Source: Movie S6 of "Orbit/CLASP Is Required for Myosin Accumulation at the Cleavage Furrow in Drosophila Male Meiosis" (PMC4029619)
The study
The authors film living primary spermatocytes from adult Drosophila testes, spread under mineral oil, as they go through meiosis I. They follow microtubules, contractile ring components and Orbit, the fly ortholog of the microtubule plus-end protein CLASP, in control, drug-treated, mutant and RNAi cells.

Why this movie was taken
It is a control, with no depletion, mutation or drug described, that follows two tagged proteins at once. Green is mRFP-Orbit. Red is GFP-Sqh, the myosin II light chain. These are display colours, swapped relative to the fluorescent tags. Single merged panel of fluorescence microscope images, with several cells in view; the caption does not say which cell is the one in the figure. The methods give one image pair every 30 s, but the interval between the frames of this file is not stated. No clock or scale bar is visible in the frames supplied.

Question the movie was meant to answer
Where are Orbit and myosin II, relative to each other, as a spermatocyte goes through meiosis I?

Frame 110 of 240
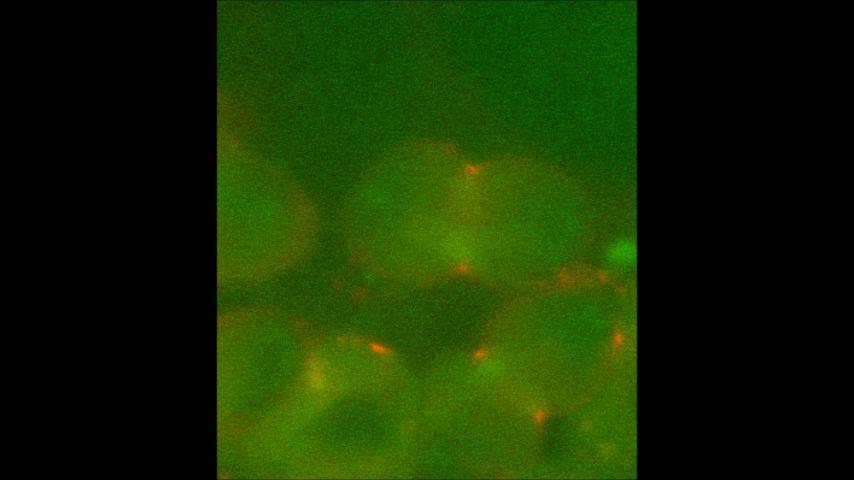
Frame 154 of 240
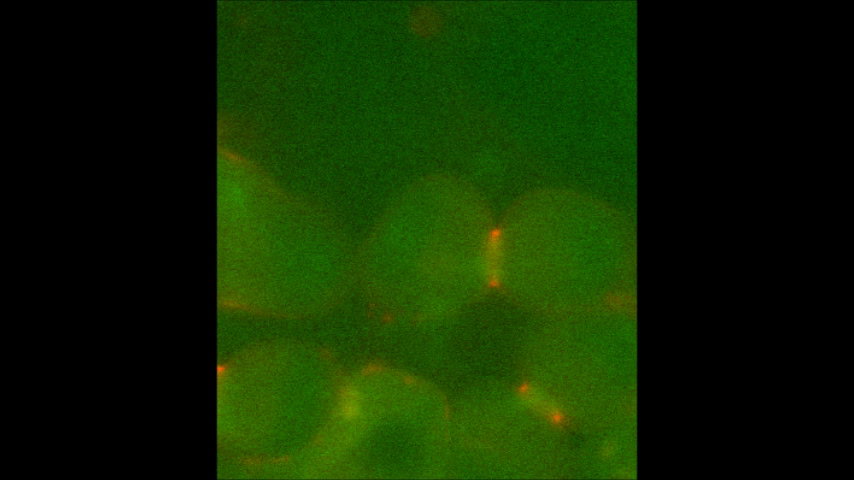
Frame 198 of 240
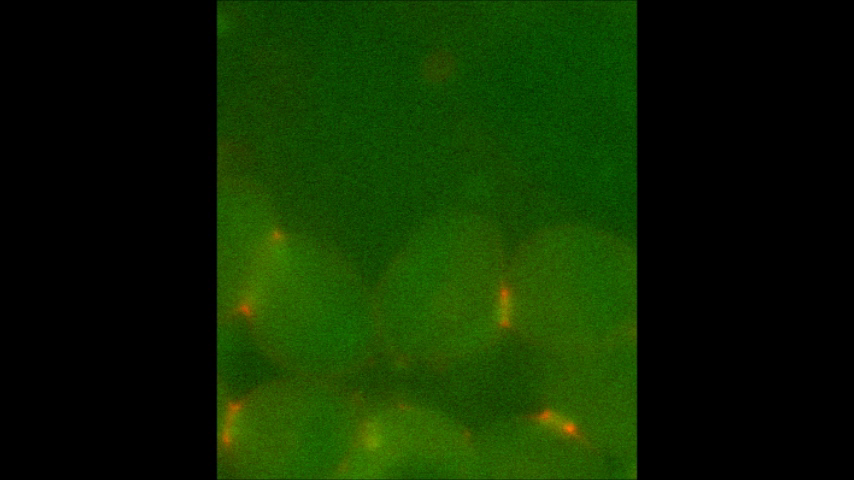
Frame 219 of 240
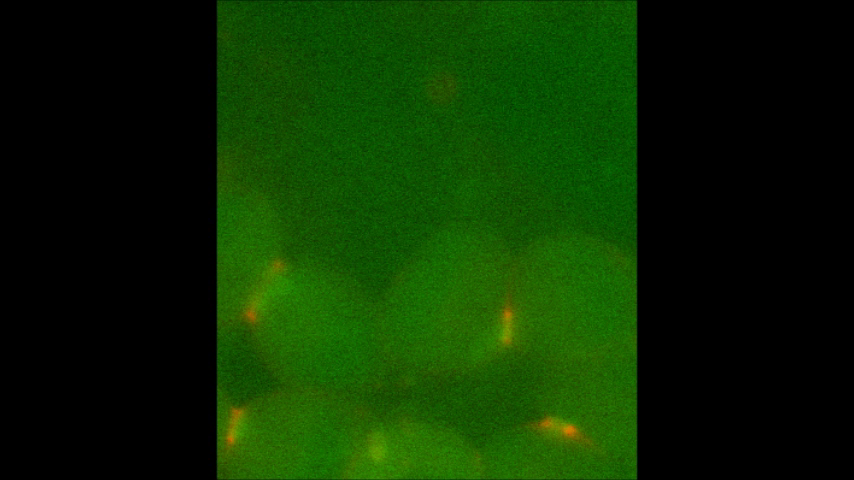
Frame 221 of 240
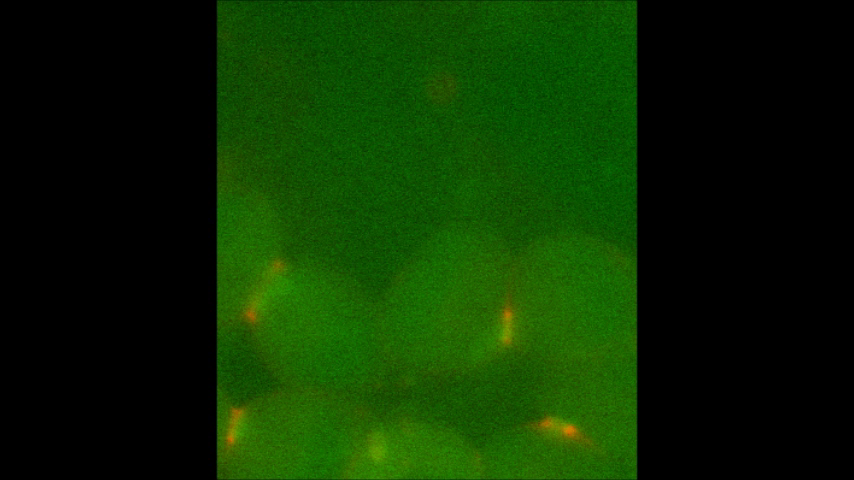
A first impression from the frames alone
The furrow cuts in mainly from the Orbit-poor side, leaving the ring off-centre toward the Orbit-rich side. In the upper central cell the myosin II spot far from the main Orbit patch sinks deeper below the lobe surfaces than the spot beside the patch. The difference grows, so by frames 198-219 the small ring sits near the cell edge where Orbit was first strongest, and the daughters touch above it. The later upper-left cell, with early Orbit near its upper spot, also seems to cut in more from the opposite side, but its outline is less clear. Unilateral ingression is known in other cells. The link to Orbit is inference: dense Orbit-bearing microtubules may anchor or stiffen one side, or the off-centre spindle may set both. Neighbour contact, rolling or a tilted ring could also produce it.

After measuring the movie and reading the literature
One dividing sperm-precursor cell pinches mostly from one side
In one dividing fly sperm-precursor cell the pinching ring starts evenly but then closes almost entirely from one side, ending nearer the side where the microtubule protein Orbit was brightest; the few other cells that could be checked do not show that Orbit, or open space, predicts the side.

A fly spermatocyte divides by an actomyosin ring that narrows around its middle. The first reader saw that in the central cell of Movie S6 the ring ends off-centre, toward the side where Orbit was strongest, and suggested that Orbit-bearing microtubules hold that side back. The geometry holds in 1 of 3 cells measured; the Orbit link is untested as a cause and, as a rule across cells, unsupported.

The file contains only 11 distinct images, six of which cover the furrow. At the first (f110) both sides are 18 px deep. After that the Orbit side stays at 23-32 px while the far side goes 33, 49, 56, 71 and 76 px, and ring centre moves from 0.50 to 0.31 of cell height. So closure starts evenly and then proceeds from one side. The Orbit patch was already off-centre before furrowing.

The other cells speak against a simple rule. The lower-right cell has one-sided Orbit but notches of 28 and 28 px at f132. The upper-left cell leans the claimed way (9 vs 22 px, then 22 vs 28) but is cut by the image edge. In Movie S9 (anillin RNAi) one cell closes from the side with the brightest Orbit peak; with nearly equal Orbit in the two halves and a dim, depleted cell, that is weak evidence of the wrong sign.

My preferred explanation, constraint by neighbours or cell shape, is only a best guess (about 40%). The leading side faces open space in the central cell and in S9, but in the upper-left cell the open side is the shallower one, and an open gap lies directly under the lagging furrow of the central cell. A restraining off-centre spindle (about 25%), a tilted ring in a single plane (about 15%) and intrinsic one-sided closure (about 15%) remain.

The paper prints this very cell as Fig. 3B, where the late off-centre ring is plain to see, but the passages found comment only on Orbit lying inside the myosin ring. One-sided closure is well known elsewhere: contact or beads cause it in worm embryos (PMC10709429), anillin mediates it (PMC12013513), adhesion slows the attached side in HeLa cells (PMC4949487), and, nearest to this case, an abnormal central spindle accompanies it in kidney cells (PMC5715026). A limited search found no report in fly spermatocytes. What is left as new is one control cell. Scoring Orbit side, contacts and 3D ring position in many cells would decide it.

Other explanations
1. The off-centre central spindle or its Orbit-bearing bundles hold back the near side (about 25%). For: off-centre Orbit precedes furrowing by several images; a bent Orbit tail persists at the lower ring; the cropped upper-left cell leans this way; one-sided ingression with an abnormal central spindle is known (PMC5715026). Against: lower-right cell, one-sided Orbit but 28 vs 28 px; S9 has the opposite sign; the classic expectation (established knowledge, not checked here) is that an eccentric spindle makes the NEARER side furrow first.
2. Ring tilted in depth, or cell rolling, in a single focal plane (about 15%). For: no Z data; the field drifts. Against: lobe height stable at 129-143 px; Orbit mostly stays on the same side.
3. Intrinsic feedback-driven one-sided closure with a randomly chosen leading side (about 15%). For: depths equal, then diverge; myosin slightly higher on the leading half, although focus could give that. Against: nothing separates it from the others in one cell.
4. Measurement or codec artefact (under 5%): repeats cannot create the trend, and the paper's own figure shows it.

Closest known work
Nearest: PMC5715026 (opened). IFT88-depleted kidney cells have a disorganised central spindle and ingress mostly on one side, with delay on the wider side of the central spindle. Same: one-sided ingression with an asymmetric central spindle. Differs: mammalian mitosis, depletion, no CLASP.
PMC10709429 (opened): C. elegans; neighbour contact or adhesive beads make ring closure asymmetric; anillin needed. Differs: organism, 4D data.
PMC12013513 (opened): anillin mediates unilateral furrowing in the C. elegans zygote.
PMC4949487 (opened): HeLa and MDCK; adhesion reduces ingression on the attached side.
PMC8870657 (opened): review of fly male meiosis; describes Orbit and the two central-spindle microtubule sets; passages found do not mention eccentric closure.
PMC7571700 (abstract only): C. elegans CLASP limits membrane ingression in oocytes; a lead only.
Left as new: one control fly spermatocyte with measured symmetric-then-one-sided closure. The Orbit link is not established.

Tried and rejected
Treating frames as independent times: rejected, 6 distinct furrow images. Asymmetry at onset: rejected, 18/18 px at f110. Myosin richer on the Orbit side: not seen, slightly the reverse. Orbit-to-side rule across cells: not supported by the lower-right cell or S9. Open-space rule: not supported by the upper-left cell (9 px on the open side vs 22). S9 as a strong counterexample: rejected, because half-means are equal or reversed (upper/lower 96/88 at f165, 96/97 at f180, 95/101 at f210) and only the peak position (0.65-0.76 from the upper end) is one-sided; S9 depth was judged by eye.

